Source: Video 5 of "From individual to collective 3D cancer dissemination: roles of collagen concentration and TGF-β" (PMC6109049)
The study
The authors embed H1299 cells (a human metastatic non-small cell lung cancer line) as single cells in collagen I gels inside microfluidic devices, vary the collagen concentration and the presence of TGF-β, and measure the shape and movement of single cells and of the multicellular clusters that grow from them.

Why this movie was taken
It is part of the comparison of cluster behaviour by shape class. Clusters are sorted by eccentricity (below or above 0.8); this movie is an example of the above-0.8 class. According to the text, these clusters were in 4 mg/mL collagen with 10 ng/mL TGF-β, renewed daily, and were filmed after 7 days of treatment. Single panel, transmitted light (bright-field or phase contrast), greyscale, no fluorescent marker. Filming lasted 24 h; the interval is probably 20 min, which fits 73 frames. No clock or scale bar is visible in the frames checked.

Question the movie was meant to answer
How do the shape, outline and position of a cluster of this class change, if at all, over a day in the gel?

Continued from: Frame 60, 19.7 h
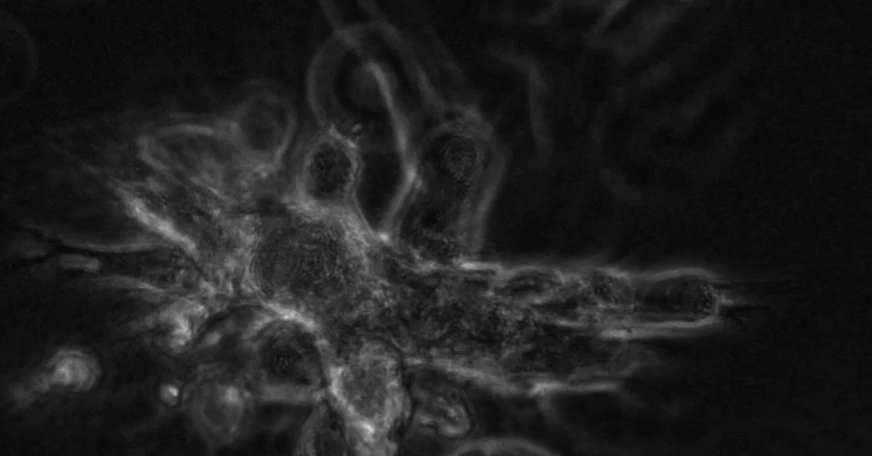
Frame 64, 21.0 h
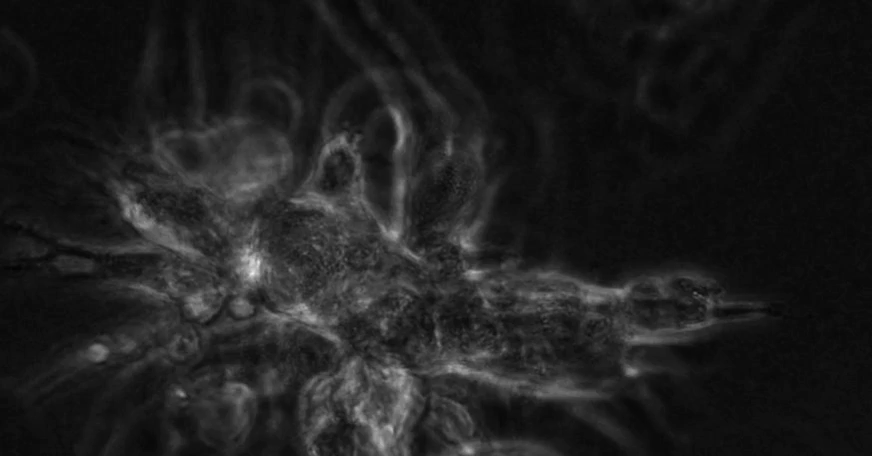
The cluster's thin protrusions shorten and regrow while its main front holds. At 20.0 and 20.3 h the long strand's front granules are sharp, but the dark process ahead of them is only about half as long as at 19.3 h; it lengthens again by 21.0 h without regaining that reach. Real shortening followed by regrowth therefore fits better than defocus alone. Granular material fills the gap between the two members, leaving a narrower front segment beyond a shoulder by 21.0 h, consistent with cells in file.

The large core body loses its rim by 20.0 h, and its granular area seems to merge toward the long strand. A roundish interior remains in the same place, so spreading is not established and focus drift could explain the change. The smooth-edged body beneath it loses its outline by 20.3 h.

The rear ball, still round at 20.3 h, is gone from view by 20.7 h, and by 21.0 h a thin, drawn-out process with a small bright spot lies there. A cell may have stretched or withdrawn, or moved out of focus. The club's swollen head narrows to a tapered cap without advancing. The core stays anchored.

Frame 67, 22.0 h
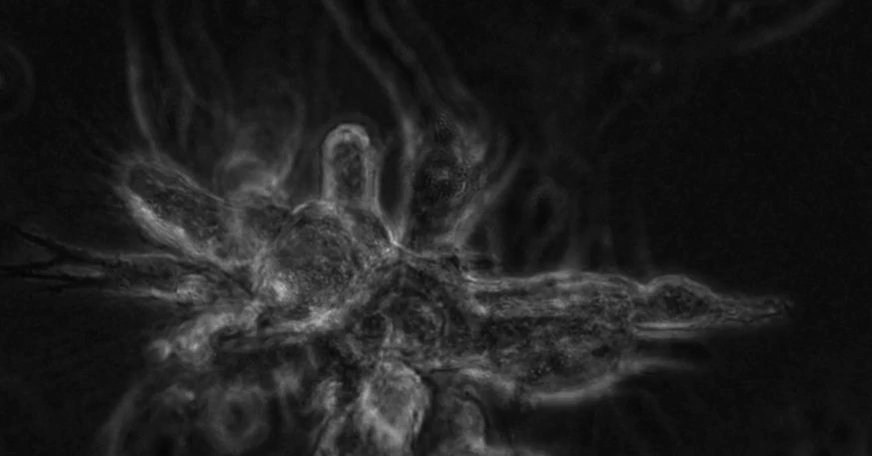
The long strand's cell material again moves into the space its fine processes had been probing. The front segment looks like a small sphere at 21.3 h, is a spindle by 21.7 h, and by 22.0 h has an oval body behind a granular taper reaching slightly beyond the process tip of 21.0 h. A leading cell probably rounded briefly, then pushed cytoplasm along the existing protrusion; the oval part itself gains little, so the bulk still lags.

The club broadens into a dome, then becomes a straight-sided, smooth-capped finger reaching slightly farther out. Its cap spikes are no longer distinct, fitting pressure-driven extension or a cell elongating along a track.

The large core body shows a clear rounded outline by 22.0 h. Next to it, at the base of the long strand, another dark granular body with curved edges becomes distinct, perhaps a cell rounding or one brought into focus. In the upper rear strand, a granular, oval cell body is now well outlined. At the lower rear, small round bodies give way to an irregular, lobed projection; cells or blebs may have merged or spread, but a focus shift at 22.0 h could also reveal it. The core stays anchored.

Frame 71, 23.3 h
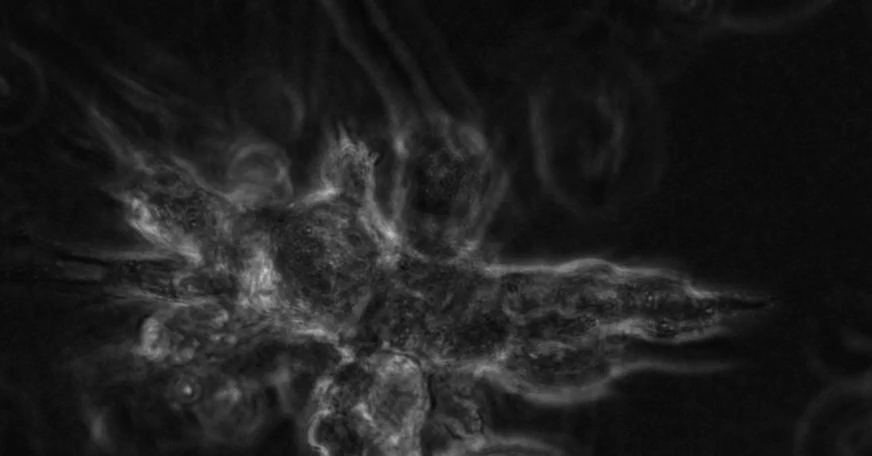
The long strand's front cell consolidates rather than advancing. The narrowing behind its oval body fills in by 22.7 h, leaving a broader, continuous granular wedge by 23.0 h. Its tip meanwhile draws back slightly, and only a thin spike projects ahead at 23.3 h. The reach gained at 22.0 h was therefore not secured; cytoplasm probably moved up behind the leading cell, or that cell shortened against weakly held collagen adhesions.

The club loses its smooth cap from 22.3 h, then narrows and becomes ragged with short spikes, bulging to one side at 23.0 h. A switch from a smooth, pressure-driven front to blebs or actin-rich spikes would fit, and its outward gain does not continue.

The large core body stays roundish, with no furrow. At the lower rear, round bodies are visible again, so the merging suggested at 22.0 h was probably a depth effect. The core remains anchored: its edges remodel, but the cluster does not migrate.

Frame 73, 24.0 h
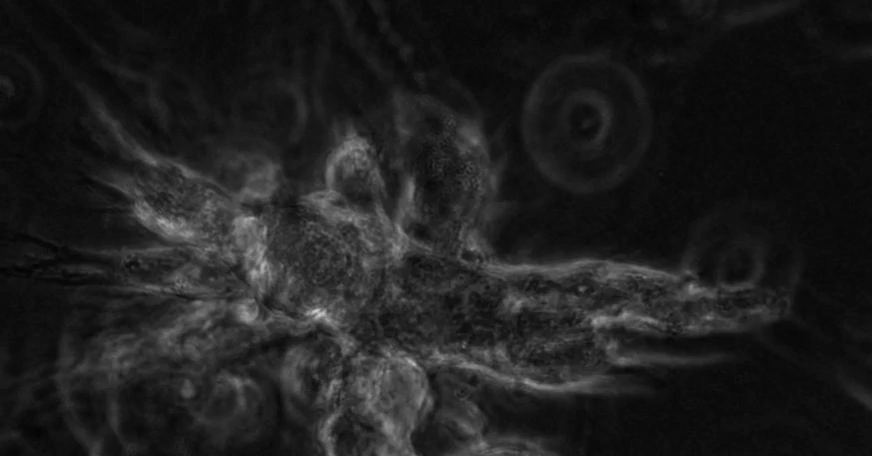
The leading cell of the long strand ends the day apparently pushing cytoplasm into its probed track again. Its thin spike holds through 23.7 h, then a broader, blunt granular front occupies that space at 24.0 h and reaches slightly past the spike's 23.3 h end. Forward flow of the cell body along an existing protrusion would fit, but the focal plane also shifts, a blurred round cell lies beside the tip in the last two frames, and only one frame shows the advance, so it may not be secured. The lower member's fine process keeps its reach.

The club's ragged, spiky cap becomes a smooth, rounded head by 24.0 h, perhaps as tension or pressure rounds it, though focus may contribute; it does not advance. Beside it, the upper spindle has become a broad, blurred oval. The large core body stays roundish and granular, without a furrow. The rear forked processes look sharper rather than clearly longer.

Over the day, this cluster repeatedly extends, retracts and reshapes its edges around an anchored core. It remains elongated and branched, with little net displacement, consistent with dense collagen limiting cell bodies more than protrusions, though cell-cell adhesion could hold it equally well.

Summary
H1299 cells in this cluster stay crowded in an anchored core while invasive strands probe the gel in several directions, so the edge changes far more than the core. The long strand goes through cycles. A thin spike grew until 5.3 h and shortened abruptly by 5.7 h. The granular front, farthest out at 6.3 to 6.7 h, withdrew by about half the width of the large core body by 7.3 to 8.0 h and stayed back until 10.7 h in several focal planes, so this retraction was real. Cell material then moved up behind new fine processes between 11.0 and 14.0 h and held that ground until 21.3 h, while the processes shortened (19.7 to 20.3 h) and regrew. It pushed forward at 22.0 h, drew back by 23.3 h and advanced again at 24.0 h. Elsewhere, two bodies in the upper spindle rounded at 12.0 to 12.3 h, a large core body looked rounded for most of the day, and a forked rear process became prominent from 15.7 h. Dense collagen and cell-cell adhesion may both restrain cell bodies, but force, adhesion and proteolysis were not visible.

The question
The movie answers this partly. The large core body keeps its place to within about a third of its own width over the day, with no sustained migration of the cluster. The outline stays branched while its processes lengthen, shorten and change width. The clearest net changes are a longer, fuller main strand and a forked rear process that nearly reaches the field's edge; the strand's last advance rests on one frame. Eccentricity cannot be followed reliably, because rear and lower parts leave the field and focus repeatedly reveals or hides others (notably 7.7, 14.0 and 24.0 h). One cluster, without a matched low-eccentricity or TGF-β-free comparison, cannot show what causes this behaviour.

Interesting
1. Fine processes lead and granular cell material later enters the same path (11.0 to 14.0 h, and again at 22.0 h), but the bulk can also retreat (7.0 to 7.3 h). Nuclear passage or loss of grip could set the pace. In other TGF-β-treated carcinoma cells in collagen, long protrusions depended on microtubules (PMC3534040). Confidence is moderate to high for the sequence, low for the cause. Test with nuclear, actin and tubulin labels, collagen reflection imaging, and metalloproteinase or microtubule inhibitors.

2. The large core body looks rounded at 9.0 to 9.3 h and for most of 10.7 to 24.0 h, with no visible furrow; gaps coincide with focus shifts. It could be a giant polyploid cell, a mitotically arrested cell or several compacted cells, and an internal divide at 11.3 to 12.0 h favours more than one. Confidence is moderate for persistent roundness, low for identity. Test with histone and membrane reporters in confocal stacks.

3. The club's cap alternates between spiky and smooth without sustained advance: spikes at 13.3 h, smooth at 22.0 h, ragged by 23.0 h and rounded at 24.0 h. It may switch between actin-rich and pressure-driven protrusion. Confidence is low to moderate because of focus. Test with actin and membrane reporters while inhibiting ROCK or Arp2/3.

4. A blurred separate cell passed the long strand between 17.3 and 18.7 h, covering much of the core body's width while the cluster held still. Being part of a cluster, not only collagen density, may restrain movement. Confidence is low, because that cell's depth and surroundings are unknown. Test by tracking single and clustered cells in the same three-dimensional stacks.

